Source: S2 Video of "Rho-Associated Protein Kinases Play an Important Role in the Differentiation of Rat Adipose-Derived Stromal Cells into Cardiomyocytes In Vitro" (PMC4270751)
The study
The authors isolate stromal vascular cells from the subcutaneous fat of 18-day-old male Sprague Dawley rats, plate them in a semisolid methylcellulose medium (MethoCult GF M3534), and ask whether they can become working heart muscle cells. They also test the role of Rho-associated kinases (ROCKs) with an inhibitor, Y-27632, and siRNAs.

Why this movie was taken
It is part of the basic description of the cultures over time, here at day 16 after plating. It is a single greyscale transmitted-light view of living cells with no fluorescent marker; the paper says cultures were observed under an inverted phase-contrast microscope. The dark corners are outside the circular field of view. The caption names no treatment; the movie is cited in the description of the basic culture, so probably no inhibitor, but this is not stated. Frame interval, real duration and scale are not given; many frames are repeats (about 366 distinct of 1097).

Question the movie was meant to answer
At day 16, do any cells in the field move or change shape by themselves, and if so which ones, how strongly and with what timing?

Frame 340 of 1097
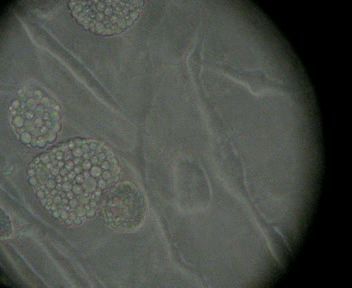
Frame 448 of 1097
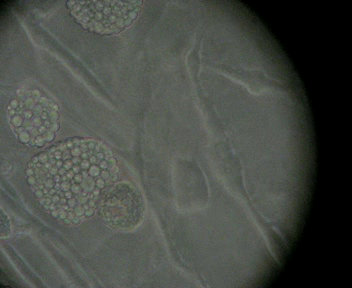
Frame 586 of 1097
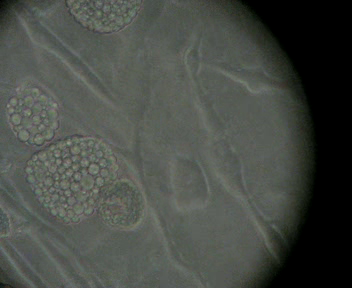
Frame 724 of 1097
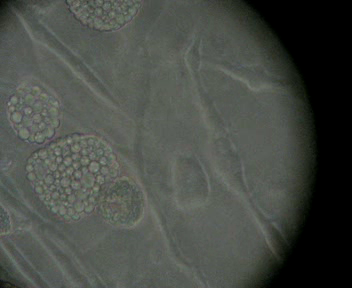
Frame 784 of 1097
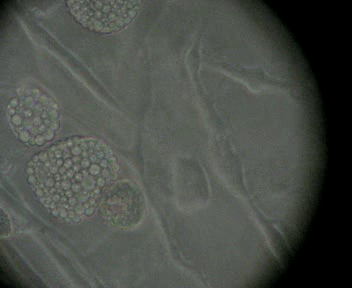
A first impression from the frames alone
The clock seems to keep ticking while the contraction fails. The notes record the last full beat at 507, faint movements near 531 and 553, and the next full beat near 579. The gaps are 24, 22 and 26 frames, which match this cell's usual interval of about 24. The 72-frame pause is therefore probably not a stopped pacemaker. A rhythm seems to continue while most of the shortening drops out. The earlier pause (321 to 391) has one faint tug near 363, 28 frames before full beats return, which is compatible but weaker evidence. In heart cells, excitation can continue when calcium release is too small or does not spread. That mechanism is a guess here, because neither voltage nor calcium is imaged.

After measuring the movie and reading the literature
Missed heartbeats in one cell were weak beats
One spindle-shaped cell grown from rat fat beats with widely varying strength, so one apparent 72-frame pause contains a moderately weak beat and a faint twitch at about the usual spacing, but its other long pauses do not show that its clock keeps ticking.

What cannot be tested comes first: neither voltage nor calcium was imaged in this cell, so excitation without contraction remains a guess. The finding concerns one cell in one movie.

The field holds several sources of motion: a strongly beating spindle cell at upper left, another pulling the fat cells, and the long spindle with a looped upper end discussed here. The question was whether its rhythm continues through an apparent pause between frames 507 and 579.

After removing drift, I measured how far the looped end approaches the lower end, which ignores shared movement, and fitted the looped end to the image change of a normal beat. Both movements are there, spaced 24, 22 and 26 frames. But 531 is hardly faint: the cell shortens almost as much as at 579, at every level measured. Only 553 is strongly reduced; it is clear in the template but below threshold in whole-cell shortening. It looked confined to the looped end, but compared event by event that difference is ordinary (6th of 46).

Across the movie, strength varies continuously about fivefold over 50 peaks and drifts down with time. The smallest peaks are uncertain, and 4 of the 12 weakest coincide with neighbour beats. The upper-left cell varies only 9% against 32%, so sampling is not the main cause, although its beats are slightly longer. I found no cause of the variation: it follows neither the preceding interval nor the preceding beat.

Does a clock keep ticking? In the chosen gap both predicted ticks are occupied. In the other long gaps only 1 of 7 is, within 2 frames; 4 of 7 within 4 frames, p=0.07. The pooled test gives p=0.01 with the discovery gap and 0.13 without it. The 321-391 pause is empty at both predicted times. Intervals cluster better on multiples of about 12, hinting at a faster rhythm with blocked beats, but that is only four distinct images and no faint contraction occurs at the skipped times.

I favour an irregular beater with strongly graded contractions. The other movies could not test it. The paper, read in full with all six figures, says only that day-16 cells contract spontaneously and rhythmically. Fluctuating rhythm in single rat fat-derived beating cells is in print, and low-amplitude beats are a recognised class in stem-cell heart cells. What is left is one beat-strength series and a caution: counting beats by eye misses weak ones.

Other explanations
1. A regular 24-frame clock continues while shortening fails (first reader). About 10% as a general rule for this cell. For: 24/22/26 in the discovery gap; pooled test including it p=0.01; 103 and 723 split their gaps 28+26 and 24+26. Against: excluding the discovery gap p=0.13; 1 of 7 ticks occupied within +-2 frames, 4 of 7 within +-4 (p 0.47 and 0.07); 933 and 953 fall 12 and 32 frames after 921, and 363 falls 42 after 321; 12-14 frame intervals reset the rhythm; full-beat intervals do not cluster on multiples of 24 (p 0.13-0.42).

2. A faster clock near 12 frames with blocked beats. About 20%; it concerns timing and can coexist with the best explanation. For: 35 full-beat intervals (531 and 553 excluded) cluster at multiples of about 12 (score 0.62, p<=0.001 against smoothed nulls). Against: 12 frames is only four distinct images; the 11 long intervals alone score 0.48; predicted 12-frame ticks in the gaps are not enriched (p=0.13 with and 0.22 without the discovery gap); and no deflection occurs at the skipped 12-frame time (-0.10+-0.03, 19 intervals).

3. Passive tug by neighbours. About 5% for 553, 10% for 531, which coincides with both neighbouring motion sources. Against: over 31 upper-left-cell beats without a full beat here the mean is 0.055, against background 0.053; but 3 of those 31 (105, 331, 713) reach 0.35-0.45, so the smallest events could be contaminated.

4. Camera undersampling of brief beats. A contributor, under 15% as main cause. This cell's average beat is slightly briefer than the upper-left cell's (neighbouring samples 0.08/0.30 against 0.23/0.43 of peak), so it would suffer somewhat more. Area under each event still varies (CV 35% against 20%).

5. Compression artefact. Under 5%: sharpness has a 15-frame periodicity, not 22-26.

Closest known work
Nearest: PMC5290532 (opened, passages). Rat fat stromal cells become beating cells that beat independently, and the rhythm of their calcium transients was 'fluctuant over time'. Same source and irregularity. Left as new: a beat-by-beat strength series for one cell, showing that some apparent pauses contain weak contractions.
PMC7810870 (opened, passages): mouse fat-derived beating cells with calcium oscillation and action potentials, described as rhythmical; no weak or dropped contractions in the passages read.
PMC4550257 (opened, passages): software for iPSC heart cells that classifies low peaks, middle peaks and irregular phase in calcium traces. Low-amplitude beats are therefore a recognised class; differs in cell type and in measuring calcium.
PMC5968354 (opened, passages): beat-to-beat contraction strength and interval from video of mouse sinoatrial tissue; same type of measurement, intact tissue.
PMC8802108 (opened, passages): pauses and short intervals in human stem-cell heart clusters under aminophylline; drug-treated.
PMC9780451 and PMC13174630 (abstract openings only): sinoatrial cells generating subthreshold signals without firing.

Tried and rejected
A twitch confined to the looped end at 553: suggested by a check, rejected after per-event comparison with leave-one-out templates (rank 6 of 46). Registration on the big adipocyte alone: it is itself pulled. Recovery effect and alternation of strength: not found. Hidden deflection at 12 frames inside ordinary 24-frame intervals: absent. Coupling to two neighbouring motion sources: 13 against 12.3 and 12 against 12.2 coincidences expected. S1 and S3 region read-outs resolved no beats at all, so they are not evidence of absence.

